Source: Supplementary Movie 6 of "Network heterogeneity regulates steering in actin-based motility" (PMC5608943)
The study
The authors rebuild flat, lamellipodium-like branched actin networks from purified proteins, without cells. A pulsed UV laser prints bar-shaped arrays of 300 nm spots on passivated glass; the spots are coated with a nucleation-promoting factor (NPF, GST-pWA) that activates the Arp2/3 complex. The standard mix holds actin, profilin, Arp2/3 complex and capping protein.

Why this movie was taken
It compares bars of the same geometry and the same high spot density, coated with different NPF concentrations. Three networks are shown side by side; the concentrations are not labelled in the frames. The signal is actin (5% Alexa-568 labelled), shown in a false-colour intensity scale, apparently from black and blue (low) through red to yellow and white (high). The NPF itself is not shown. The mix also contains 0.2 µm fluorescent beads as an intensity reference. The clock runs from 0 to 60 min, about 2 min per frame; some actin is already present at 0 min. No scale bar; bars are usually 3 × 15 µm.

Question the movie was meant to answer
How does the amount of NPF on the pattern affect the actin network that forms on it over time?

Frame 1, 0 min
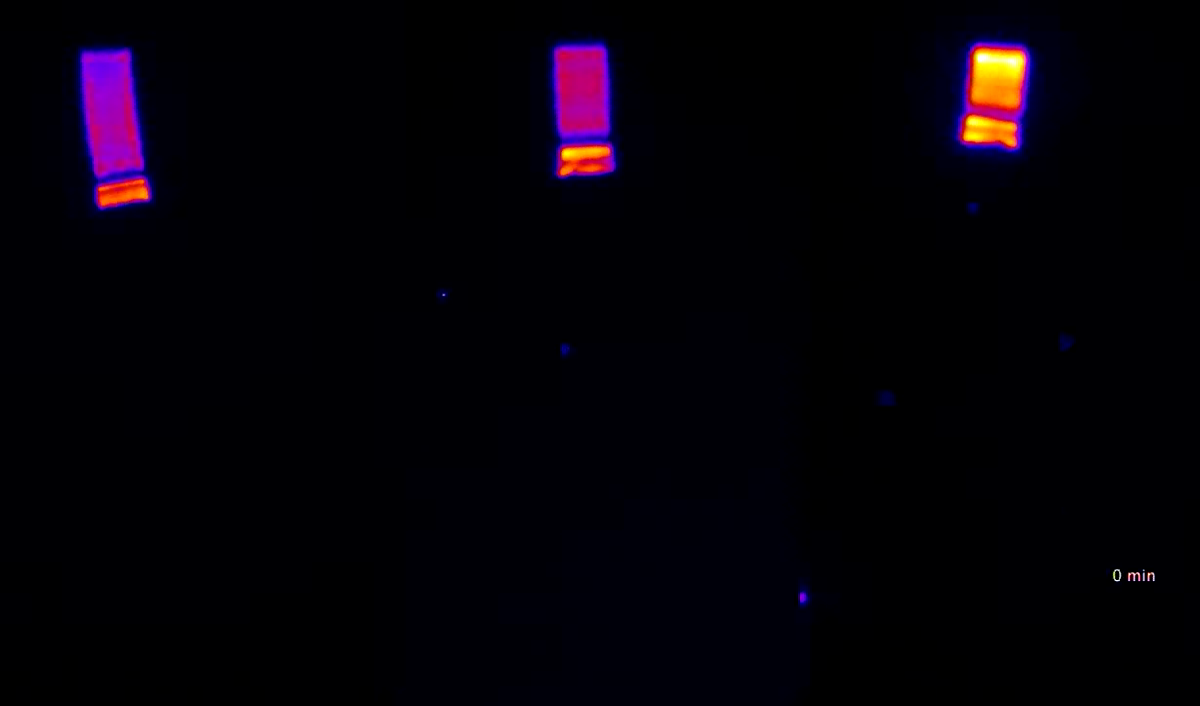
This is a lamellipodium reduced to a few proteins. NPF held on the bar delivers actin monomers to the Arp2/3 complex and activates it, and Arp2/3 starts new filaments as branches on existing ones. Profilin limits spontaneous nucleation, so assembly stays near the NPF, and capping protein stops barbed ends, keeping filaments short and the meshwork dense. In such systems new subunits add at the NPF surface and push older network outward. With geometry and spot density matched, the variable is NPF amount, which should set branching rate and so network density; whether it also sets elongation speed is the open question.

Growth is already under way. Each bar carries a coherent, nearly straight actin sheet, with a shorter, separate block of actin beyond a dim gap at one end. NPF is unseen, but a thin band of slightly raised actin at the opposite end of the first sheet, and a dense zone there in the third, suggest that the NPF bar lies at that end and that gap and block are the oldest network. The sheets differ inversely in density and length: the first is longest and sparsest, the middle one intermediate, and the third about half as long and far denser. The third probably has the most NPF, its many branches perhaps sharing limited local monomer, though one frame cannot exclude different start times. The faint isolated specks are probably reference beads.

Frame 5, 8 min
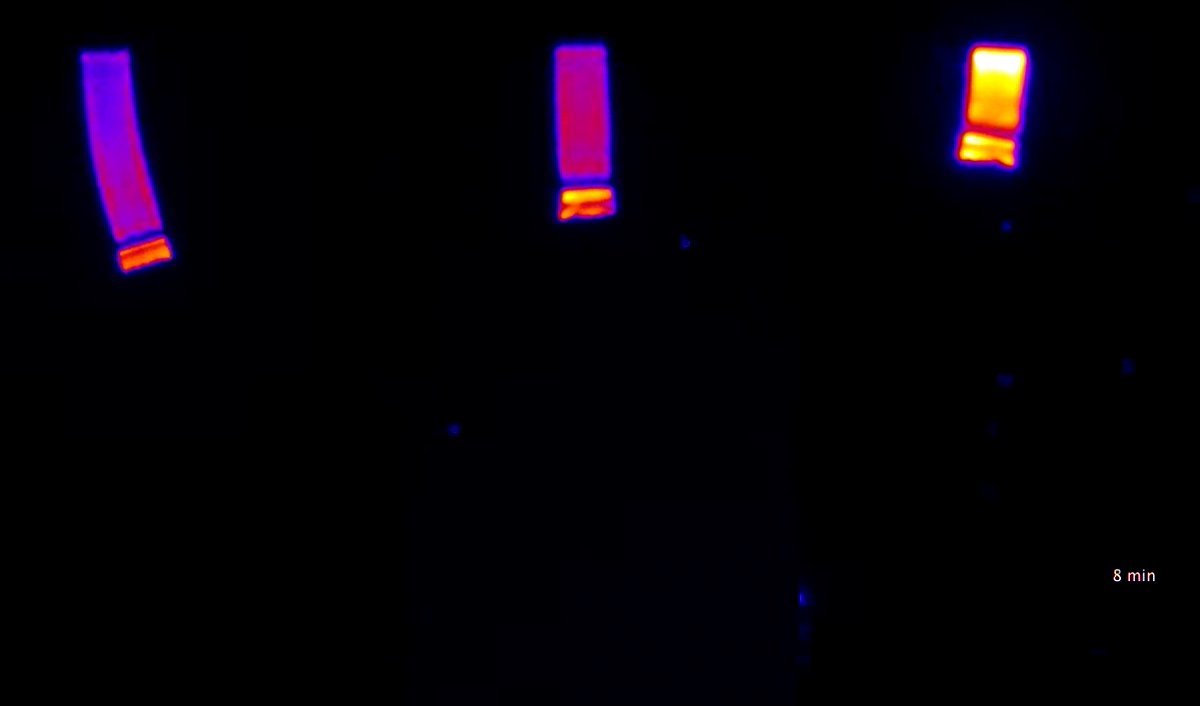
Each bar keeps feeding new network outward from one fixed edge, and the densest network grows slowest. The sheet edge opposite the gap stays put while the gap and end block travel away almost unchanged in size, so insertion occurs at the fixed edge, where the NPF probably is, and the block is older network pushed ahead.

The sparse first network advances about one and a half times as far as the middle one and almost four times as far as the dense third, so start times alone cannot explain the length differences. More branches probably compete for local monomer, slowing each barbed end, though denser networks could also meet more resistance.

Near its pattern, newly made network is sparser than older network in the first sheet but denser in the third. The first sheet also bends toward its denser side, where newly made network is about a tenth denser, as expected if denser regions elongate more slowly. That rule is not general: in other heterogeneous networks of this kind the denser part grew faster and the network curved toward its sparser side (PMC6417862).

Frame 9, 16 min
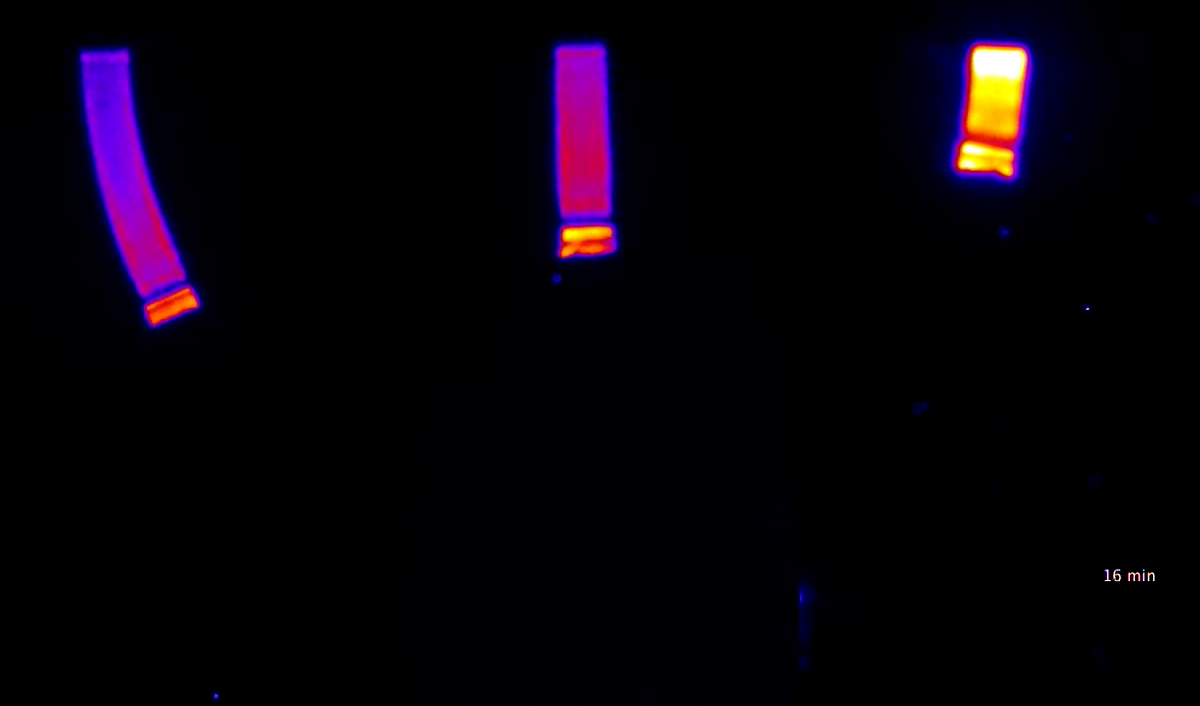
All three patterns keep assembling network but all are slowing, and the densest falls further behind. The first and middle networks each advance roughly a tenth less than in the previous eight minutes, so the first still travels about 1.5 times as far as the middle one. The third loses nearly half its pace, and the first now travels about six times as far as it does, up from almost four.

Near the third pattern, the zone of very dense actin has deepened, so filaments are packing in while the network moves out less. That fits many branches draining local monomer and slowing each barbed end, although load from the packed meshwork could also contribute. The matching small slowdown of the two sparser networks suggests a milder limit acting on both, such as a falling supply of some component, but the three networks may not share one pool.

New network in the middle sheet is now clearly sparser than its older part. The end blocks keep their size and lose no signal, so old network shows no visible disassembly, as expected without an added disassembly factor.

The first network's tip has turned about seven degrees further, with its denser side still inside the curve, supporting unequal growth across its width.

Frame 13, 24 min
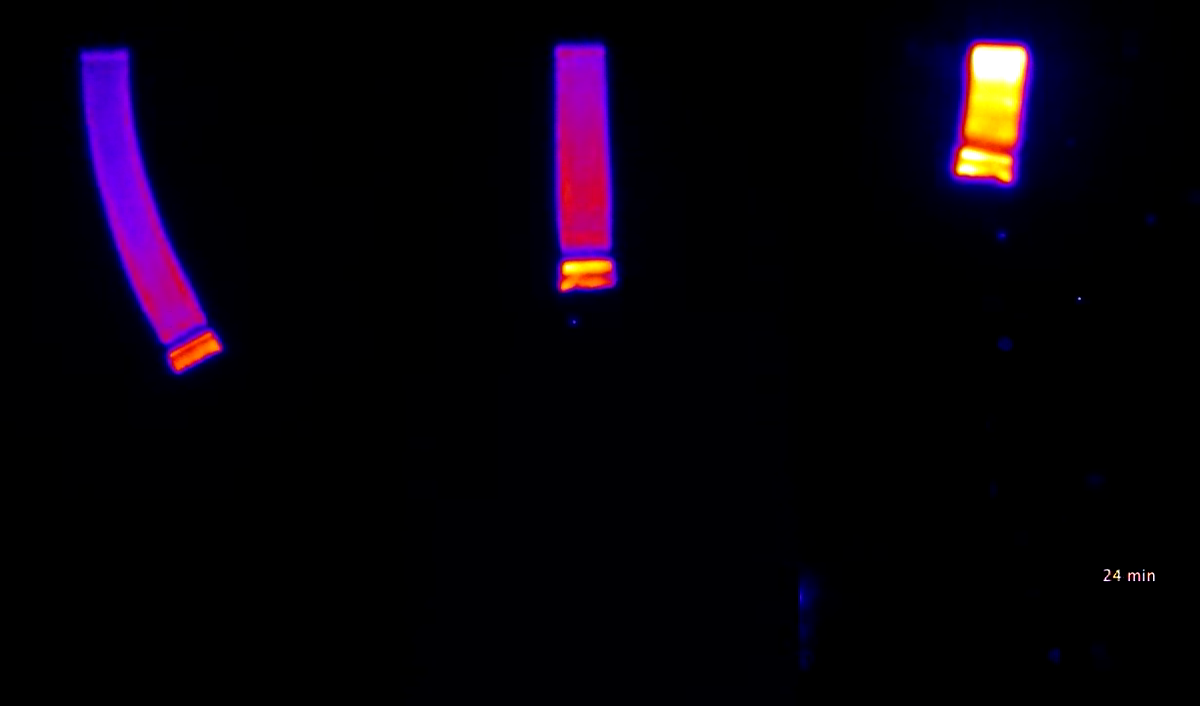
The three networks keep assembling at different and falling rates. The first still advances about 1.5 times as far as the middle one, both at a little under four fifths of their starting pace. The densest has dropped to under a third of its own, so the first now travels about nine times as far, though the third's short displacement makes that ratio approximate. Actin in the third's pattern-proximal zone reaches the top of the intensity scale, so further packing there could go unseen.

In the first and middle sheets, the sparser new network now extends farther from the pattern. Bleaching would more readily dim the older actin, so this probably reflects less branching per unit of advance; in the middle sheet older actin has also grown somewhat brighter, which adds to the contrast. A gradual fall in available Arp2/3, active NPF or actin could both thin the network and slow it, but these frames cannot separate them.

The first sheet's tip turns a few degrees further while its older part largely keeps its shape, so curved new network is being added at the base. The middle sheet stays nearly straight, implying balanced growth across its width. The end blocks still show no disassembly.

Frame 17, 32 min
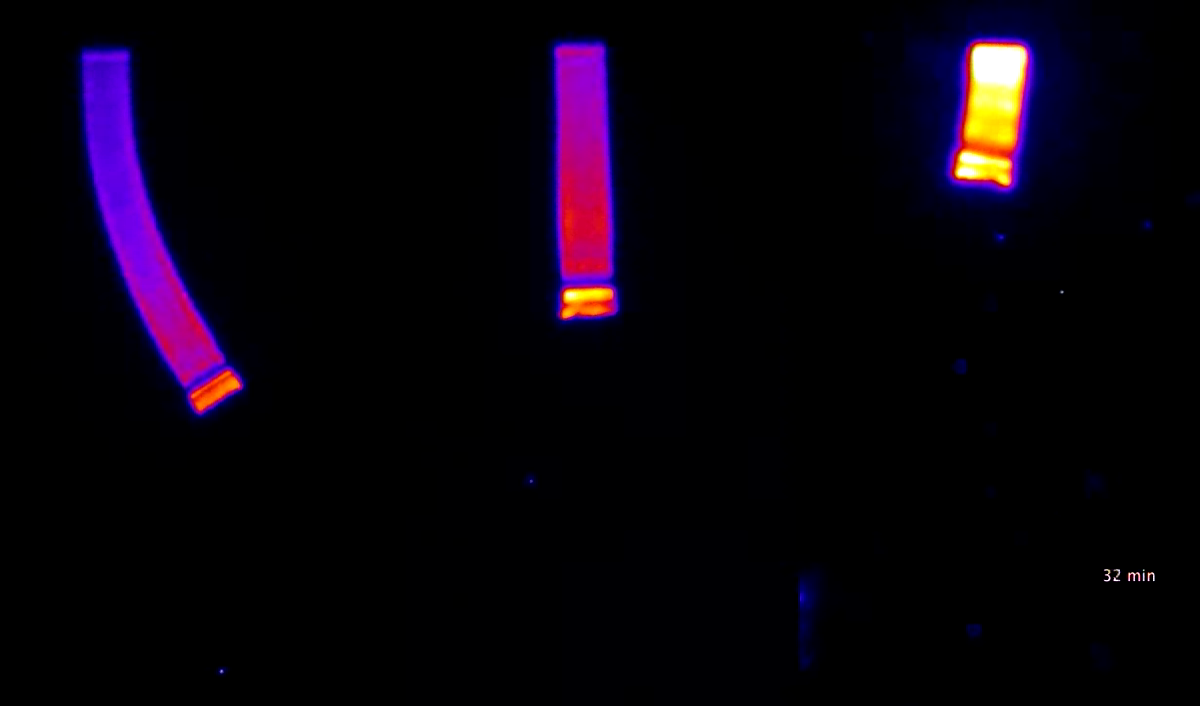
All three networks go on slowing: the first and middle now advance at about two thirds of their starting pace, in the same ratio of about 1.5, and the densest at about a fifth of its own. The third moves only about a twelfth as far as the first, a shift too small to give an exact ratio. The equal fractional loss in the two sparser networks points to something common to both, such as falling supply of actin or Arp2/3 or ageing NPF. The third's much larger loss needs something extra, perhaps stronger local monomer depletion where its barbed ends are most crowded, or load and crowding at the NPF surface; its saturated signal hides how dense it really is.

A thin band of slightly higher actin marks the fixed edges of the first and middle sheets, supporting that edge as the NPF line where branches form. Beyond it, the sparse zone lengthens as network flows outward.

The first sheet's tip turns only a few more degrees, and the stretch next to its base looks straighter toward the end of the interval, so growth across its width may be becoming more balanced, although the new network is still denser on the inside of the curve. The end blocks persist.

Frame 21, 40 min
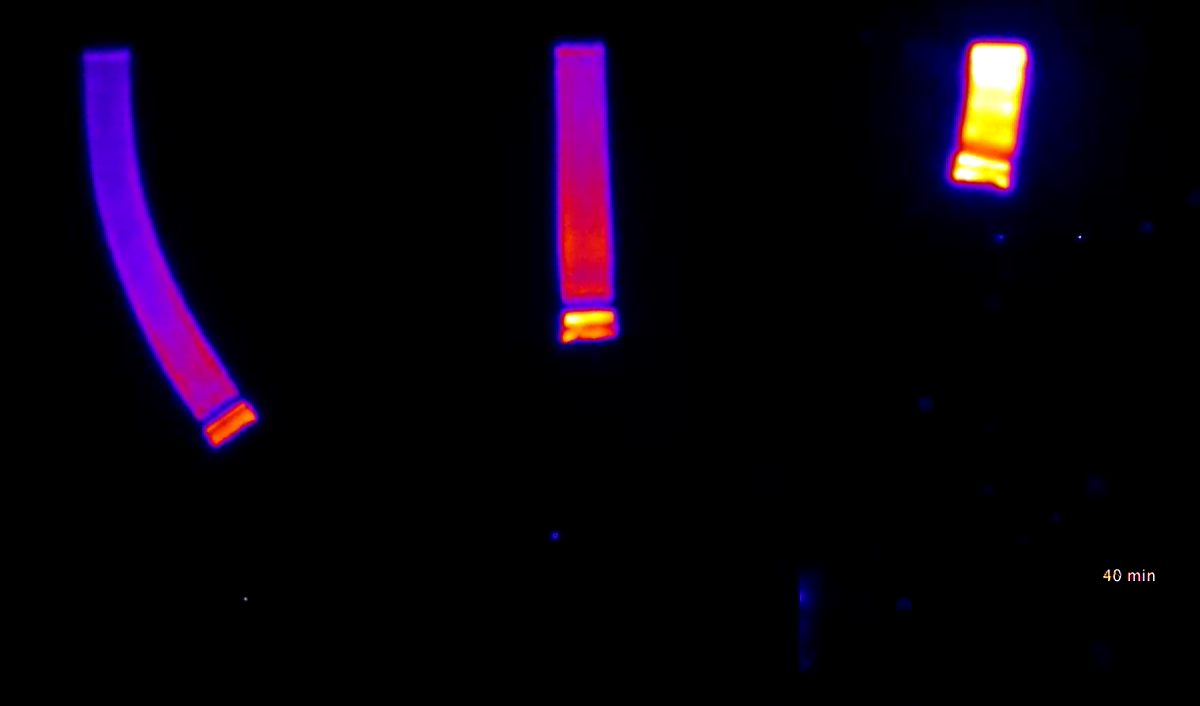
The first and middle networks keep assembling in nearly the same ratio, about 1.5, but at little more than half the pace they started with, while the dense third barely shifts. Because the two sparser networks have lost the same fraction of their speed, a limit common to both is likely, such as a falling supply of actin or Arp2/3 or loss of active NPF. The third's far greater loss suggests that conditions at its own surface, such as monomer shared among many barbed ends or mechanical hindrance, add to it.

The first sheet's direction changes within the interval. Its tip is first pushed almost straight away from the pattern, then shifts sideways toward the inside of the curve, turning only a few degrees. The stretch next to the base stays nearly straight, and the density difference across the new network falls from about a tenth to almost nothing. Both fit more balanced insertion across the bar, as I suggested, so the late sideways shift may be passive pivoting of this long, sparse sheet.

The first sheet's older part looks very slightly dimmer at the end while the middle sheet's becomes brighter, so a focus change is as plausible as actin loss. The end blocks persist.

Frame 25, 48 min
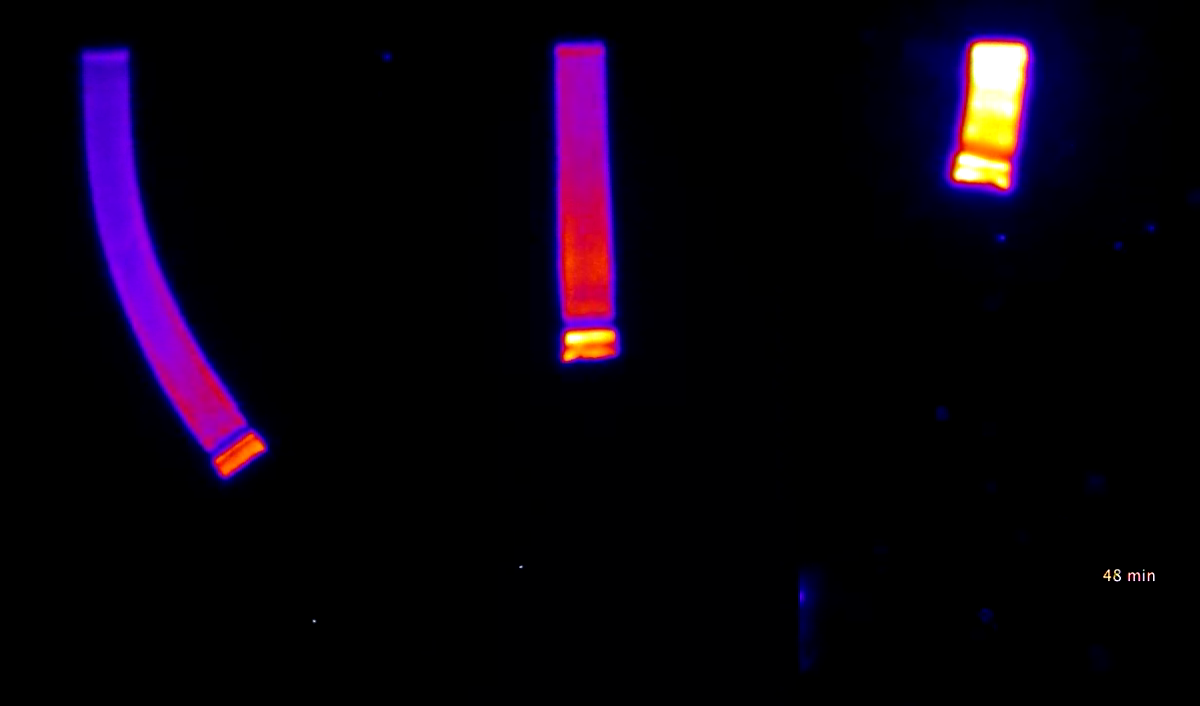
The first and middle patterns still make network, now at just under half their starting pace, the first end block travelling about 1.65 times as far as the middle one. The third shows hardly any advance. Its actin signal is saturated near its pattern, so I cannot measure how fast filaments assemble there, but the saturated zone widens by about a fifth. Actin may therefore still be going in without moving the network out. Continued elongation on the other two argues against a fully exhausted pool, if they share one, but not against a declining one.

The first sheet's sideways swing fades: its end block still drifts toward the inside of the curve early on, then moves almost straight away from the pattern, with little further turning. That is what even insertion across the base would produce, and its newest network is now nearly equally dense on both sides.

Its older actin regains the signal it seemed to lose at 40 min, making focus the likelier cause of that dimming and still giving no evidence of disassembly. The middle sheet's older actin keeps brightening as it moves out. The sparse new zone lengthens again behind the slightly denser band at the fixed edge.

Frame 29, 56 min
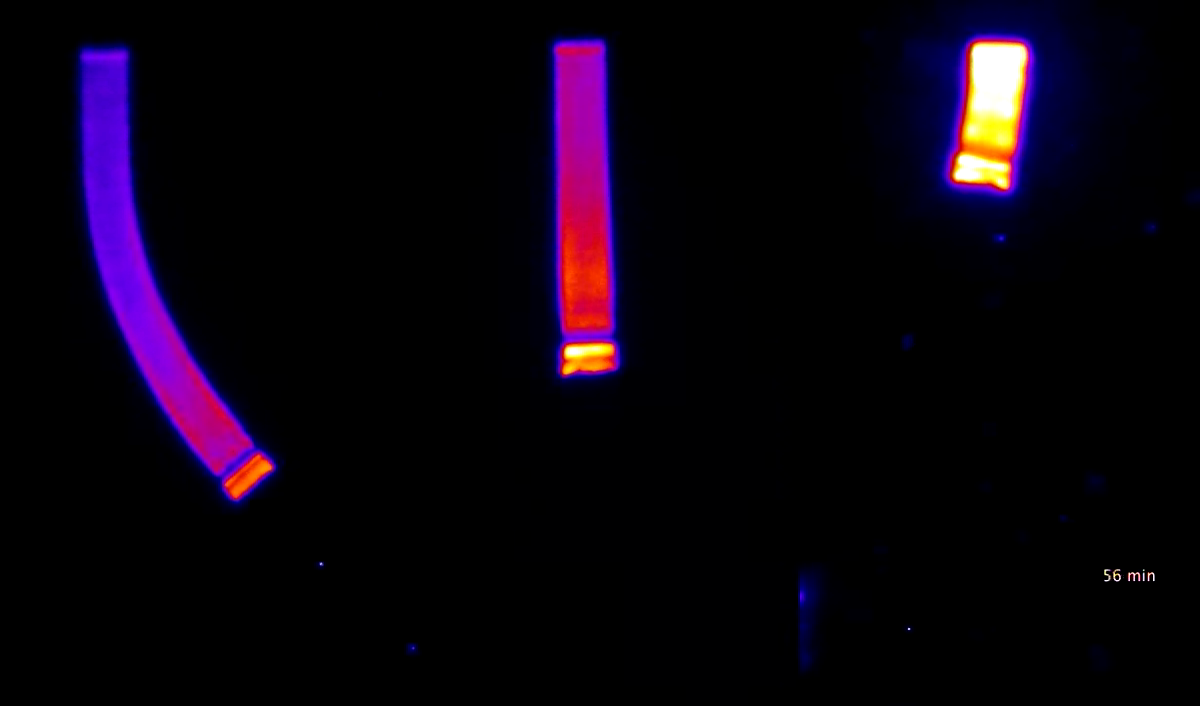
Nearly an hour in, the first two patterns are still inserting network at their NPF edges, at roughly a third of their starting pace, while the third network stays stalled. The first end block travels about 1.7 to 1.8 times as far as the middle one, slightly more than early on because the middle network is slowing more. If NPF amount follows actin density, as I have assumed, more NPF gives a denser network that is slower and loses speed sooner.

The third network shows no measurable advance, yet its saturated zone grows by about a third and the dim gap beyond its sheet keeps filling in. Actin is probably still being incorporated without outward movement. The middle sheet's older actin also brightens a little, so focus, illumination or glare could contribute.

The first sheet does not advance evenly. Around 52 min its tip pauses while the free sheet swings toward the outside of the curve, then it moves on and drifts back inward, turning a few degrees overall. Already-made network moves sideways in this swing, so it is at least partly passive bending or pivoting of a long, sparse sheet. Only later does the newest network become denser again on the inside of the curve. The old end blocks persist.

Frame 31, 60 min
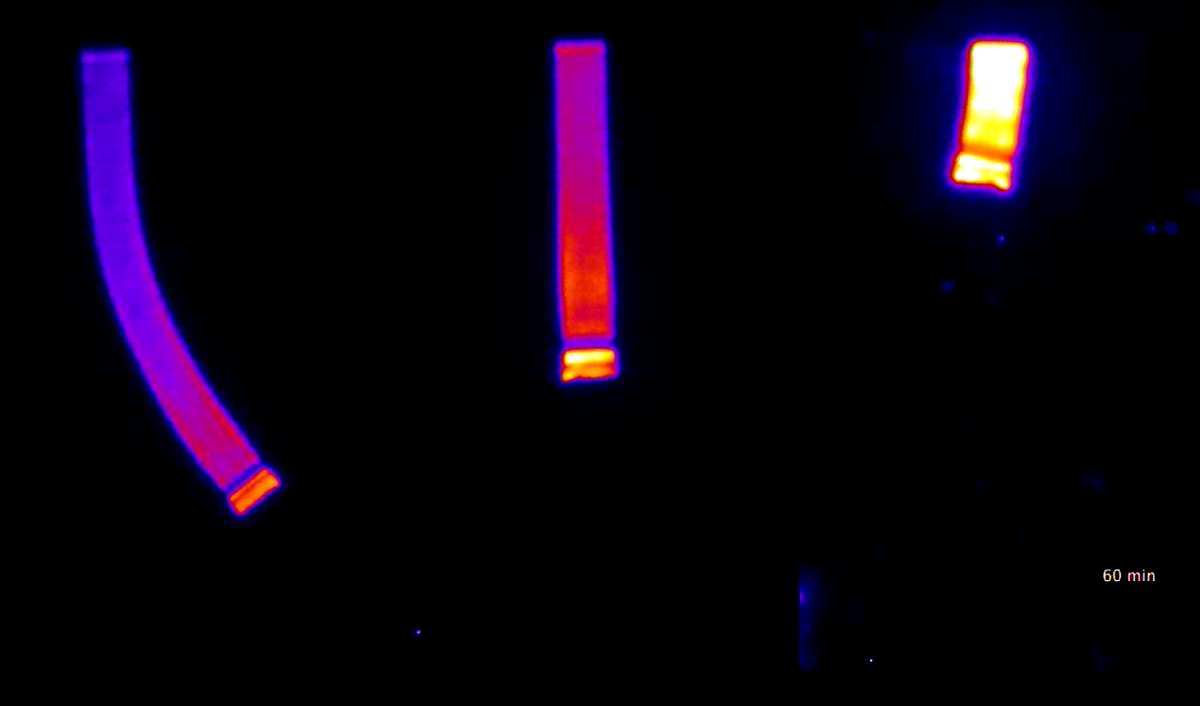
At the hour, the two sparser patterns still build network from their fixed edges, while the densest shows no measurable advance. The first end block moves about twice as far as the middle one, or slightly more. Over four minutes that figure is approximate, but the ratio has crept up from about 1.5 because the middle pattern has lost more of its speed: it now grows at under a third of its starting pace, the first at somewhat under half. The middle's new network is at most a few percent denser, so more branches competing for monomer would not readily explain its extra slowing.

The first network moves almost straight out, then its whole free length shifts toward the inside of the curve with little turning of the tip. Actin just beyond the base shifts too, so the sheet probably tilts at its attachment. Just beyond the base it is again roughly a tenth denser on the inside of the curve, so uneven insertion may contribute, but passive recoil could do the same.

Overall, if actin density reports NPF amount, more NPF gives more branching and a denser network, but slower elongation that also declines faster. Local monomer competition could cause the difference; the near-complete arrest of the third may also need hindrance at the NPF surface.

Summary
NPF on each bar activates Arp2/3, which branches new actin filaments at one fixed edge. Insertion there pushes older network, including a dense end block behind a dim gap, away from the pattern. At 0 min the three networks already differ: the longest is sparsest, the shortest densest. Over 0–16 min the first end block travels about 1.5 times as far as the middle one and 4–5 times as far as the third. The third makes about 70% of its advance in those 16 min and none measurable after 48 min.

All three networks slow throughout. The first and middle lose speed together, to little more than half by 32–40 min. By 48–60 min the first moves at slightly under half its 0–16 min speed, the middle at about a third. Both networks in Supplementary Movie 7 also slow to about a third, so this common decline probably belongs to the assay. Exhaustion of bulk actin is not the obvious cause: in a closely related assay the chamber held vastly more actin than the networks, and growth was described as steady (PMC6417862). The third slows earlier and far more, so it needs an added, local cause. Newly made network thins in the first two, most in the first half hour, while the third's dense zone widens to the end, suggesting that actin still goes in after outward motion stops. No old network visibly disassembles.

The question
The movie answers this partly. If actin density ranks NPF amount, more NPF gives a denser network that elongates more slowly and loses a larger fraction of its speed. The density order is clear at 0 min, and the 0, 16 and 32 min frames show the speed order. The 48 and 60 min frames show the third stalled while the others still grow, more slowly. Density alone does not set speed: where spot density was varied instead, denser networks grew faster (PMC6417862), and the denser network in Supplementary Movie 7 also grows faster. Local monomer depletion, reported for such networks (PMC6417862), would fit a penalty for too much NPF at a given spacing, whereas clustered NPF alone speeds up barbed ends (PMC5753033). NPF is neither labelled nor seen, each condition has one network, and the densest signal saturates. The frames cannot say whether local monomer competition or mechanical hindrance stops the third, nor whether the relation is graded across other NPF amounts.

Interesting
The first network curves toward its denser side, mostly before 32 min. Its newest network is about a tenth denser on that side until then, nearly even from about 36 to 50 min as growth straightens, and uneven again at the end. Uneven density across one base probably steers growth; I am moderately sure, since the sheet also swings passively and the middle sheet stays straight despite a similar, opposite imbalance. In Supplementary Movie 8 one network curves toward its denser half and another toward its sparser half, as expected if steering follows the slower side, whichever that is. Printing bars with an NPF gradient across their width, at low and high NPF, would test this.

Old actin brightens steadily as it moves outward, despite likely bleaching: by about 40% in the middle sheet and at least that in the third, but only by about a tenth in the first. Uncapped ends may keep growing inside the denser networks, or these may compact; confidence is low, because focus, glare or uneven illumination could do the same. Adding a second actin colour midway and tracking bleached marks would separate these.

All three networks carry a gap and dense end block, and the blocks differ less in density than the first two sheets differ from the third. In a related assay networks lift off the pattern, meet the chamber's top, bend and then grow flat (PMC6417862), so the block may be the first-made network from before that bend. An early assembly phase may also depend less on NPF amount. This is a guess, since it predates the movie. Imaging labelled NPF and actin from mixing, in three dimensions, would test it.

